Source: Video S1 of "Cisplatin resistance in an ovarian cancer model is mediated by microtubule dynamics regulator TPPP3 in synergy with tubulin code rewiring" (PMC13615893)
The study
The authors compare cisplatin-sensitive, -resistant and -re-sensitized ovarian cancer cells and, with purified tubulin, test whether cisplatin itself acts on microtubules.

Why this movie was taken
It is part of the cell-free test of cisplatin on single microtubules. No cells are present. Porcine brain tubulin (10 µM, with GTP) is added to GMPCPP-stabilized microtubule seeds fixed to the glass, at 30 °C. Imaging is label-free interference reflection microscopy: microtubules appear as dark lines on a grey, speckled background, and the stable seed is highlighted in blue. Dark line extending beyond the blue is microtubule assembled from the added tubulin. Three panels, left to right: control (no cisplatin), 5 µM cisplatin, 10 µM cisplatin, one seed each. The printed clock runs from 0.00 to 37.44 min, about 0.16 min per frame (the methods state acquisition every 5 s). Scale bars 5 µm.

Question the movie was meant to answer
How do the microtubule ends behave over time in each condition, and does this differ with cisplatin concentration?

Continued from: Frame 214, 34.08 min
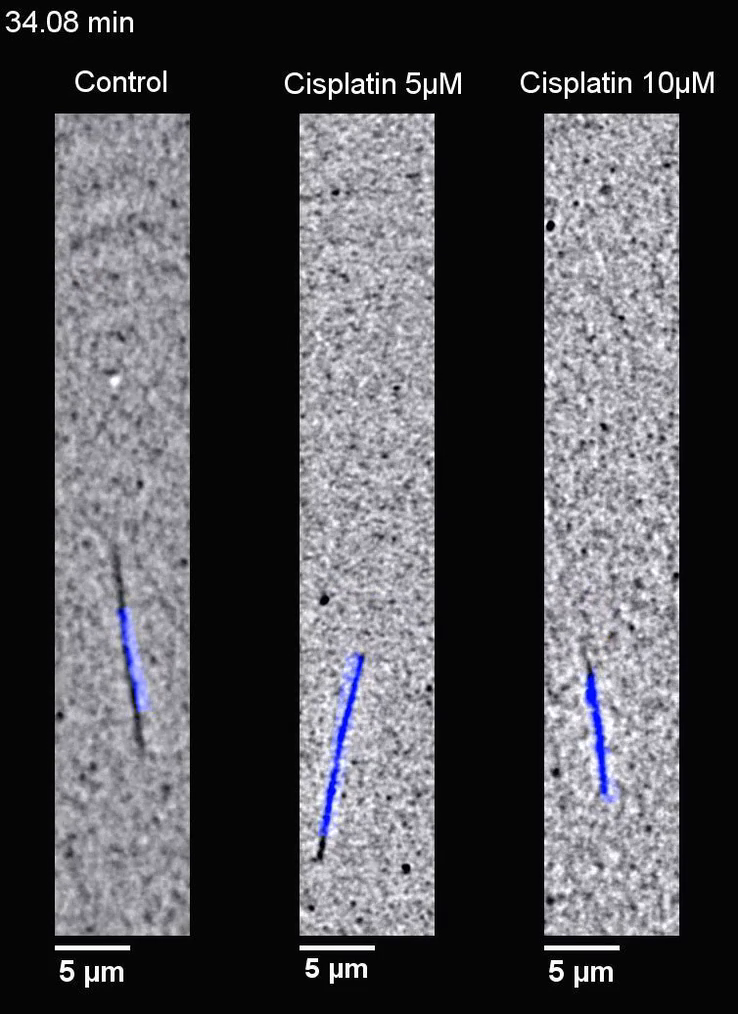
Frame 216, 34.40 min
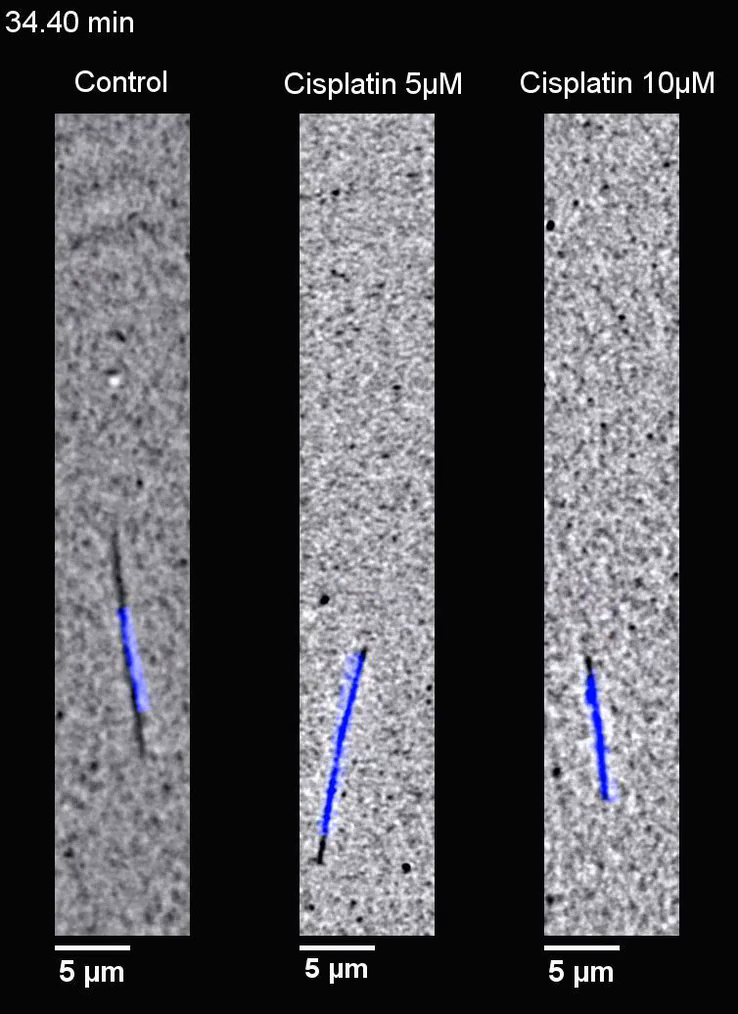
The probable plus ends are all growing from their recent collapses, and none undergoes catastrophe in these 20 seconds, so the count stays at seven and nine with drug against three in control. The control arm lengthens from about 4 to 5 µm, so GTP-tubulin is adding quickly. The 5 µM plus end, which was level with the highlight, now pushes out a stub of roughly half a micrometre. The 10 µM stub roughly doubles, from about half a micrometre to 1 µm, at close to 2 µm/min. Both treated ends are again rebuilding a growing tip soon after failure, and the 10 µM one is doing so about as fast as brisk control phases, which fits the view that cisplatin leaves assembly largely available.

The probable minus ends barely change, with about 3 µm in control and 2 µm at 5 µM; the 10 µM one creeps forward to the edge of the highlight.

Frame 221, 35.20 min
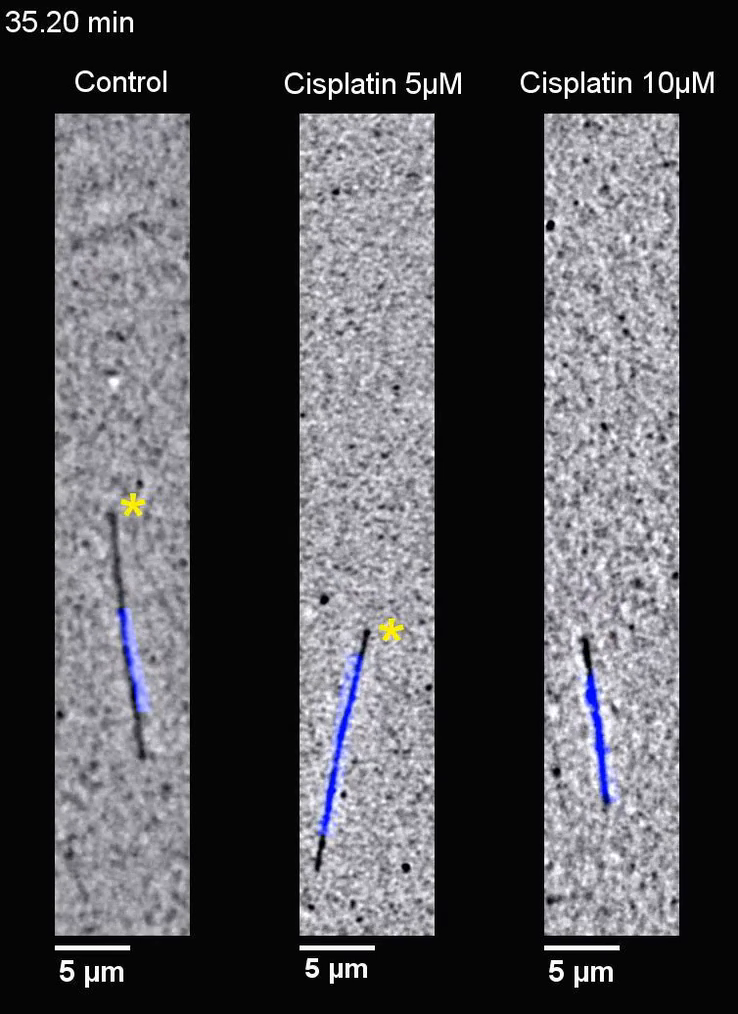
All three probable plus ends gain lattice over this interval, so GTP-tubulin addition still outpaces any cap loss. The control arm goes from about 5 to 6.5 µm, the 5 µM stub from about 0.5 to nearly 2 µm, and the 10 µM stub from about 1 to nearly 2.5 µm. These average gains are similar, at about 1.6-1.9 µm/min, which again argues against simple slowing of assembly by cisplatin in these phases. The 10 µM end does most of its growing early and is slower in the second half, whereas the control and 5 µM tips keep advancing to the end of the interval.

Asterisks now mark the control and 5 µM tips, and earlier ones preceded catastrophe by about half a minute, but neither end is visibly shrinking or stalled, so its growth gives no warning of cap loss. The count stays at three in control, seven at 5 µM and nine at 10 µM. The probable minus ends extend slightly, and the 10 µM one now reaches about half a micrometre past its highlight.

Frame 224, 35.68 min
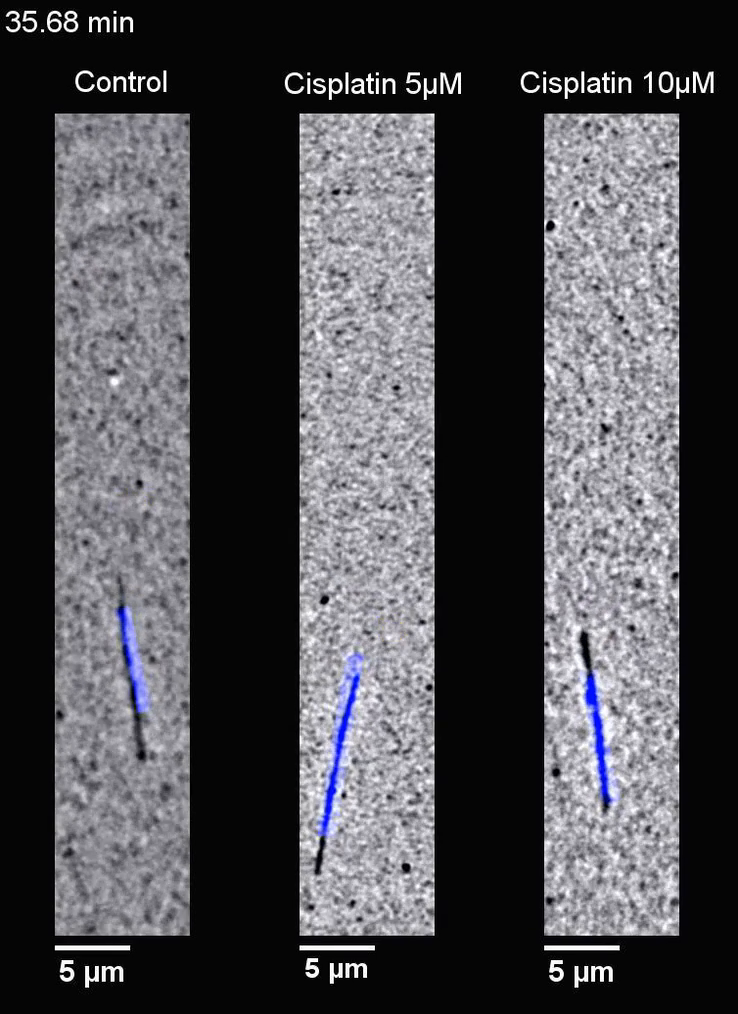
Two probable plus ends lose their caps almost together, in control and at 5 µM, confirming that the asterisks mark catastrophes. The 5 µM stub of nearly 2 µm is already fading at 35.36 and gone by 35.52 min, and the lattice again retreats about 1.5 µm inside the highlight. The control grows to nearly 7 µm at 35.36, is faint along its outer part by 35.52, and by 35.68 only a 2 µm remnant is left. Shrinkage of at least 15 µm/min, several times its growth rate, fits unprotected GDP-tubulin peeling away. Neither end stalled first: both were growing at about their usual rate until the frame before they shrank, so their caps were lost abruptly at this time resolution.

The count is now four in control, eight at 5 µM and nine at 10 µM. This control failure came after under 4 min of growth, its shortest run yet, so control and treated lifetimes overlap and the difference is one of frequency.

The 10 µM end stays capped, gaining about 0.4 µm. The probable minus ends barely change, unaffected by the collapses opposite them.

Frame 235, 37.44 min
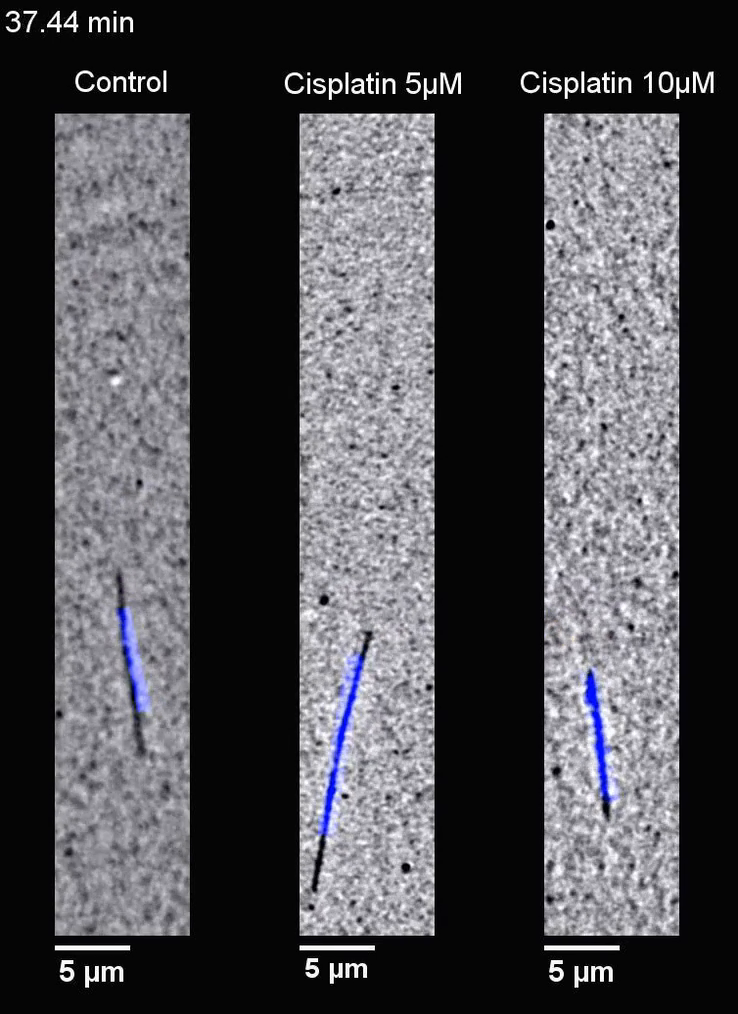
The 10 µM plus end now loses its cap, while the other two rebuild from their collapses. Its arm grows from about 2.7 to 4 µm by 36.48 min, then stops gaining as its tip fades, and it is gone by 36.96. The fading probably reflects protofilaments of uneven length or a tip already fraying, though a tip lifting off the glass would also lose contrast. The control's remnant vanishes by 35.84, but its seed has templated about 2.4 µm of new lattice by the end. The 5 µM end refills the highlight by about 36.4 and extends 1.5 µm beyond it, regrowing at about 1.6 µm/min. The 5 µM and 10 µM minus ends gain about 1.3 and 0.5 µm, so assembly continues there with drug; the control's loses about 1 µm near 36.6 min and regrows.

The movie closes with four plus-end catastrophes in control, eight at 5 µM and ten at 10 µM, over similar total growth time. Shorter lifetimes, with average growth only modestly slower (about 1.7, 1.5 and 1.3 µm/min), suggest that cisplatin weakens the cap or lattice contacts. The minus ends do not follow that pattern, failing about seven or eight times in every panel. One microtubule per condition cannot establish an effect, or a dose dependence between 5 and 10 µM.

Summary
Tubulin dimers assemble onto stable GMPCPP seeds, and each growing end survives while its GTP-rich cap is renewed faster than hydrolysis erodes it. All three probable plus ends grew at first, reaching about 19 µm in control, 17 µm at 5 µM cisplatin and 8 µm at 10 µM. The treated ends collapsed near 6.4 min and the control after 8.64 min. Cycles of regrowth and catastrophe followed. The control grew without a break for more than 12 min, passing 20 µm by 30.08 min, before failing by 30.88 min and again near 35.5 min. The treated ends resumed growth within about half a minute of each collapse but usually failed after shorter growth. I counted four catastrophes in control, eight at 5 µM and ten at 10 µM, one of them a stub of under half a micrometre; the asterisks mark the same number. Probable minus ends grew more slowly, at about 0.3-0.8 µm/min, and had about seven or eight shortenings in every panel, the control's usually stopping partway. At 37.44 min the control and 5 µM plus ends were regrowing, while the 10 µM end was back at its seed.

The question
The movie answers this partly. Ends in every condition alternate between steady growth, abrupt collapse and regrowth. With cisplatin, plus ends fail two or more times as often over similar growth time, and usually at shorter lengths. Growth averaged about 1.7 µm/min in control, 1.5 at 5 µM and 1.3 at 10 µM, but phases overlapped widely and some 10 µM phases reached 2 µm/min, so a shorter-lived cap or weaker lattice fits better than blocked assembly. Minus ends show no such difference in failure number. At 5.28 min all three plus ends are growing; 24.48 min shows a long control arm beside a short 5 µM arm and a bare 10 µM end. The 35.20-35.68 min frames show that control ends fail too. One microtubule per condition cannot establish an effect or a 5-versus-10 µM difference.

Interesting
1. The longest treated growth phases came first: 17 µm at 5 µM, then never above about 9 µm; 8 µm at 10 µM, then never above 6 µm. Cisplatin might act progressively as it aquates and binds tubulin. Confidence is low, because chance or ageing could do this, although control grew for 12 min late on. Preincubating tubulin with cisplatin for different times, with washout, would test it.

2. Treated ends retreated inside the highlighted region and refilled it: the 5 µM plus end after every collapse, always by about 1.5 µm, and the 10 µM minus end from 3.04 min onward, by about 1.3-2.6 µm. Labile lattice under the highlight is likelier than seed loss, because the retreat began early and did not grow steadily. Ends that look bare beside the highlight may therefore already be growing. I am confident of the retreat, less so of its cause. Fluorescent GMPCPP seeds with cisplatin but no free tubulin would separate these.

3. The 10 µM plus end slowed in the last 0.8 min before most of its catastrophes (for example to under 1 µm/min before 11.2, 24.3 and 36.9 min), whereas control and 5 µM ends often failed at full speed, as near 35.4 min. Gradual cap erosion or uneven protofilaments at the tip could explain the slowing. Confidence is moderate, since this is one microtubule and its growth often slows throughout a phase. Faster imaging with labelled EB protein, and cryo-electron microscopy of tips, would test it.

